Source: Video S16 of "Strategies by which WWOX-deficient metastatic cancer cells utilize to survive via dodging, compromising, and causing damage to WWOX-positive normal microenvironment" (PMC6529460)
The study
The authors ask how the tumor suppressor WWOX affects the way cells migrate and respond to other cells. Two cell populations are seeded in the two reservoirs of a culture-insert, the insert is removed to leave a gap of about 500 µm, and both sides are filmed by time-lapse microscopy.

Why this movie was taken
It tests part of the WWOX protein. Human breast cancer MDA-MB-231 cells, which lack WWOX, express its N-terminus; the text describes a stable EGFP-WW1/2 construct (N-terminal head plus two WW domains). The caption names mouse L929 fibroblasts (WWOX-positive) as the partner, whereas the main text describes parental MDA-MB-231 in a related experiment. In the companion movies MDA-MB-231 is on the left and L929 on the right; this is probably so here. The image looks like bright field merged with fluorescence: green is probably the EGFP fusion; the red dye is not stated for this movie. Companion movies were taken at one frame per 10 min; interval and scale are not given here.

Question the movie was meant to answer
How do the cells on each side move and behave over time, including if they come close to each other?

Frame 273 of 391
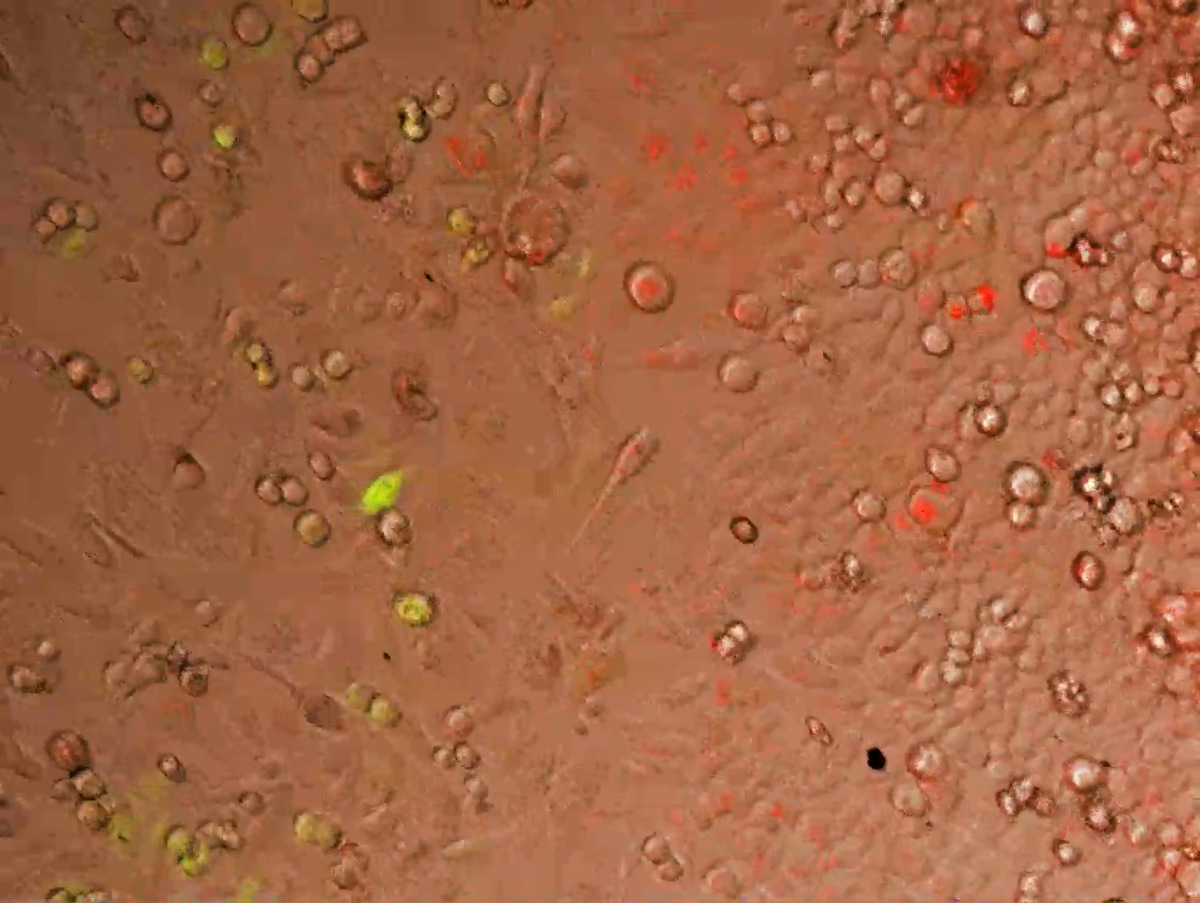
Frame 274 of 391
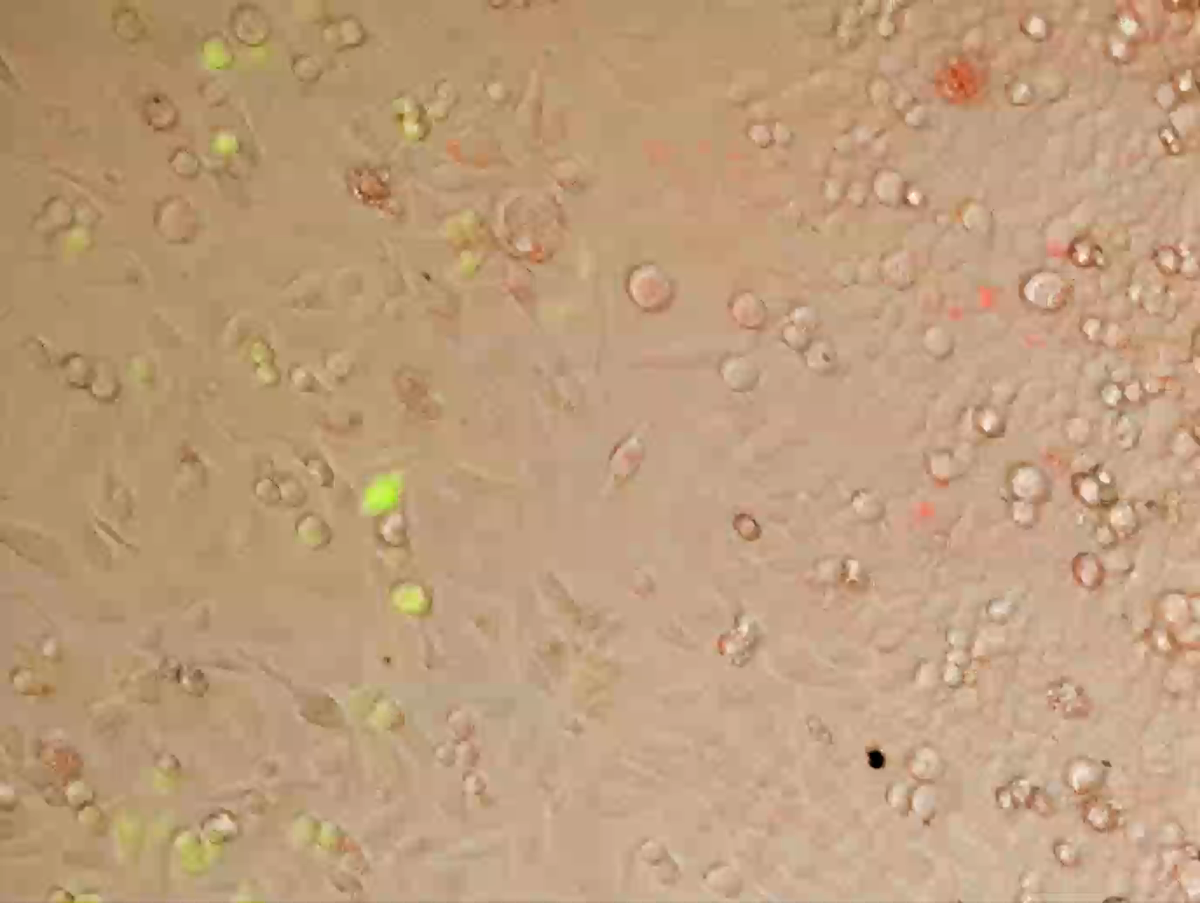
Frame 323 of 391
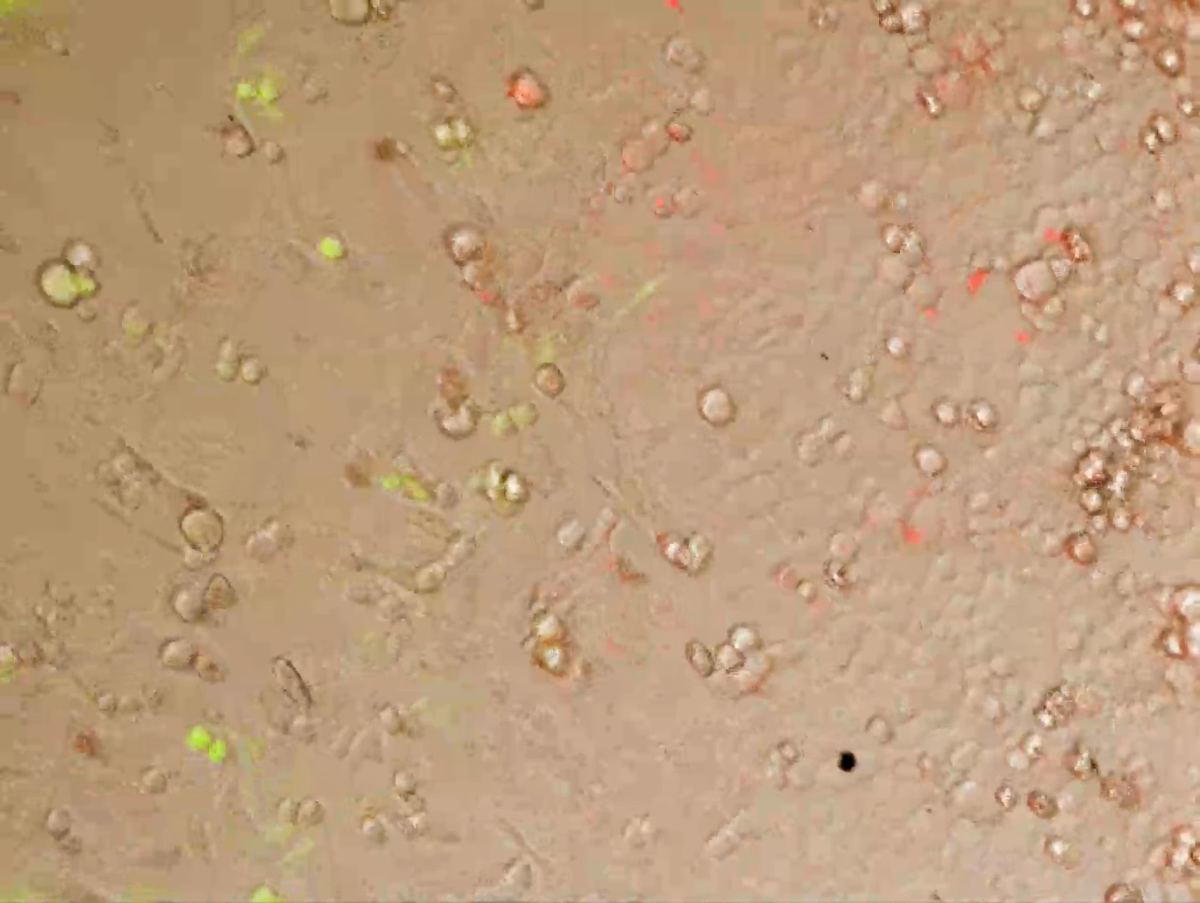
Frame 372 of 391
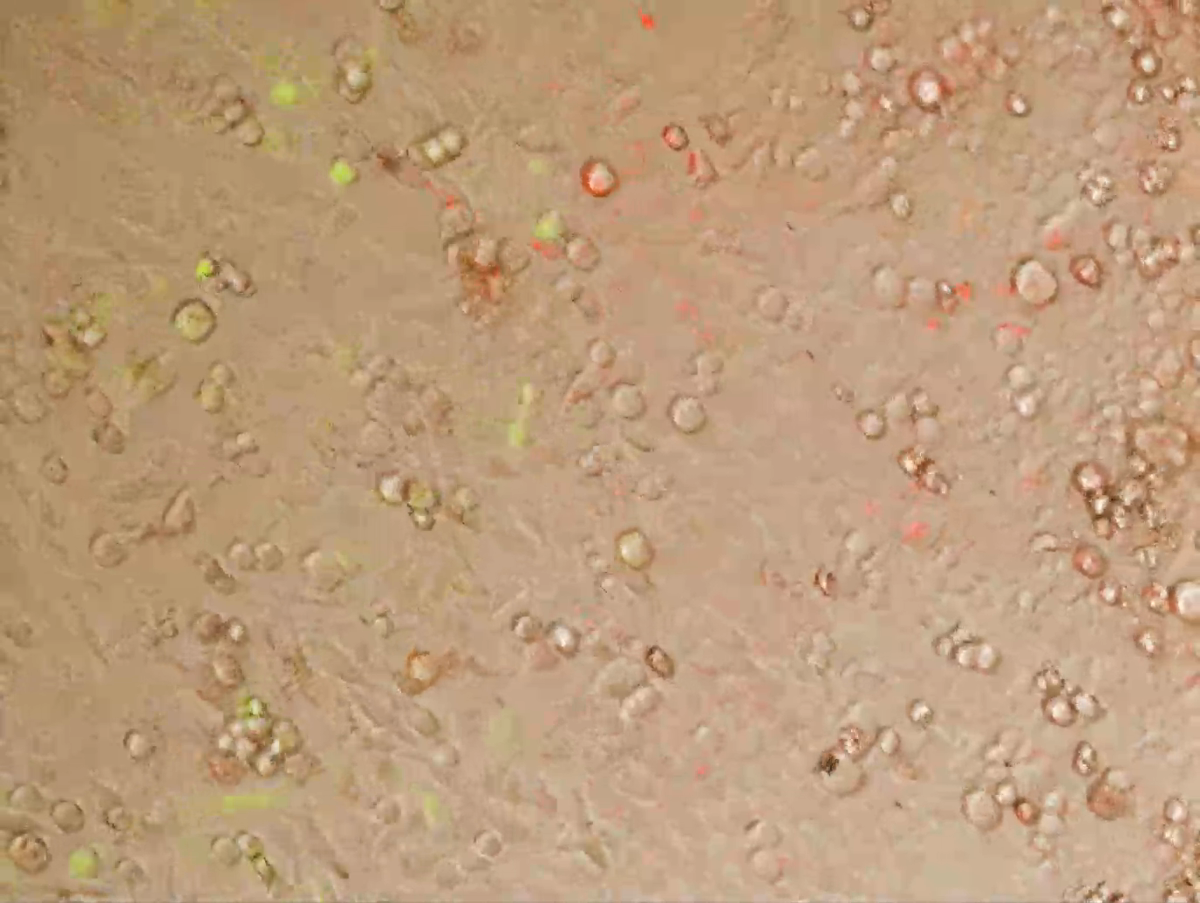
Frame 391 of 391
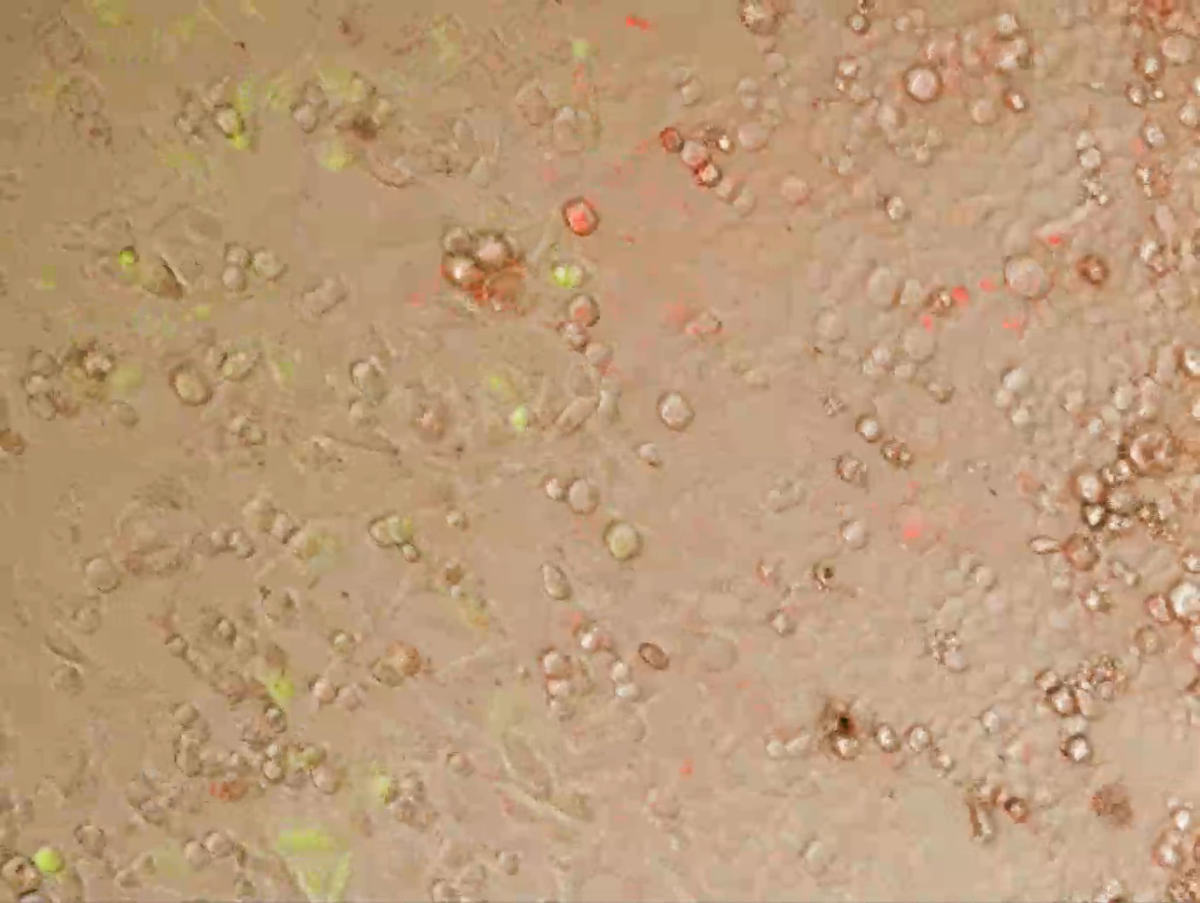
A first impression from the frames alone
The strongest EGFP cell loses most of its signal within about ten frames, possibly by membrane rupture. Seen: this cell is the brightest for well over 100 frames, in flat, spindle and compact shapes. At frame 313 it is a very bright, elongated cell. At frame 323 only dim, patchy fluorescence is left there, beside a brownish body. A small round EGFP cell in the same view stays bright, so a display change does not explain the loss. My notes read it as flattening, but earlier flat phases of this cell stayed bright. Established: sudden loss of a soluble fluorescent protein is a common sign of membrane rupture. Inference: the highest expresser may have died lytically, so high fragment levels may be costly. Flattening, defocus, exit of the bright cell or a neighbour moving over it remain possible.

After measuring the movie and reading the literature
One bright green cell darkens within one frame
One very bright cancer cell compacts and then loses about two thirds of its green signal between two consecutive frames; bursting is the likeliest cause, but no dye tested this, the cell may have floated away, and one cell cannot show that the protein fragment was harmful.

The tests that would settle this, a permeability dye and an EGFP-only line, do not exist for this movie. What follows rests on one cell and one event.

The movie shows MDA-MB-231 cells carrying an EGFP-tagged N-terminal piece of WWOX moving toward L929 fibroblasts. One cell behind the front stays very bright for over a hundred frames. The first reader, comparing frames 313 and 323, saw it go dim and suggested membrane rupture.

The loss is real and sharper than the stills suggested. The cell is still saturated at frame 318 and dim at 319. Green excess in a fixed aperture falls by 59-74% in that step, and saturated pixels go from 109 to none. Just before, the cell compacts. Two other EGFP cells hold their signal and the image difference is ordinary, so display, splice, bleaching or codec refresh do not explain it. Flattening is unlikely: the glowing area shrinks. A second bright cell does flatten, but over more than ten frames; its summed signal also falls somewhat, so the display is not strictly conservative. Whole-frame green drops by what this cell lost. Five other step candidates in the movie were inspected and none is a real loss.

What remains is lysis or detachment. Sudden loss of cytosolic GFP after membrane failure is well documented (PMC5682879) and would appear as one step at 10 min per frame, the interval assumed from the companion movies. A dim residue in the old footprint fits a leaking corpse. Against it, a dim tail was there beforehand, the residue later separates into two pieces moving apart beside round cells, and no ghost is resolved. Cell Tracker Red is uninformative here. I put lysis at about 60% and detachment at 30%.

That high fragment levels are costly is not supported. The count is one event. This cell was bright for more than 100 frames, and it was not even the largest signal of the movie: an early top-left object had a larger sum and showed no detected step loss. The other movies opened carry no EGFP.

The source paper does not report it. Fig. S10d shows two stills of the fronts, and the S16 legend, which says transient transfection where the main text says stable, mentions only merging. Fig. 6 shows other experiments. A later paper describes 'explosion' of WWOX-deficient cells, MDA-MB-231 included, under stress (PMC8211909). This is a probable single example of a familiar kind of death.

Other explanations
(1) Detachment: the bright rounded cell floated off between two frames, leaving dim neighbours, about 30%. For: it had just compacted; the separate dim tail persists; the residual later behaves as two pieces; an object that leaves the field also gives the measured fall in whole-frame green. Against: no out-of-focus or displaced bright object is seen afterwards, and much of the residual lies in the old footprint. (2) Flattening or focus change, about 5%. Against: the footprint shrank and wide apertures lost the signal too. Contrast case: the lower-left EGFP cell does spread and dim, but gradually: peak 130 at frame 336 to 47 at 350, wide-aperture sum about 109,000 to 68,000. That sum is not conserved either, so the display does lose some signal when a cell flattens; only speed and footprint separate the two cases. (3) A neighbour moving over it, about 3%: no new cell covers the footprint at 319. (4) Bleaching, display or codec artefact, about 2%: other cells and image difference unchanged. Division: rejected, two daughters would conserve the summed signal; it fell 59-74%.

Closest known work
PMC5682879 (opened), nearest: GFP- and tdTomato-expressing macrophages lose fluorescence precipitously minutes after Sytox entry in pyroptosis. Same: abrupt loss of a soluble fluorescent protein as a sign of membrane failure. Differs: macrophages, induced pyroptosis, dye present. Left as new: only one probable, unproven example in an untreated EGFP-WW1/2 MDA-MB-231 cell. PMC8211909 (opened; later paper on the same WWOX encounter system): WWOX-deficient cells, MDA-MB-231 among them, die by non-apoptotic 'explosion' after UV or related stress; propidium iodide uptake is described for L929R. Same: sudden lytic-looking death in this cell line. Differs: imposed stress, no EGFP-WW level. PMC5386674 (opened): bubbling cell death with overexpressed Smad4/Hyal-2/WWOX after hyaluronan; differs in stimulus and in three-construct overexpression. PMC6294780 (abstract only): events before membrane rupture in pyroptosis.

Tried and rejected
A first whole-movie tracking run returned nothing and was redone faster. Inspected the five other step candidates in this movie: 0 of 5 real; they are threshold crossings, a moving doublet or dim patches. Tested the next brightest cell (lower left): gradual spreading, not a step. Looked for a Cell Tracker Red drop: footprint red excess 4 to -1, uninformative. Looked for dye loss in S10: division, dimming, separation in the 3 inspected. Brightness against fate could not be tested: tracks end at display switches or edges and there is no control line. Searches for GFP-loss death assays, EGFP toxicity and WW-fragment toxicity in MDA-MB-231 gave nothing closer by title and opening.

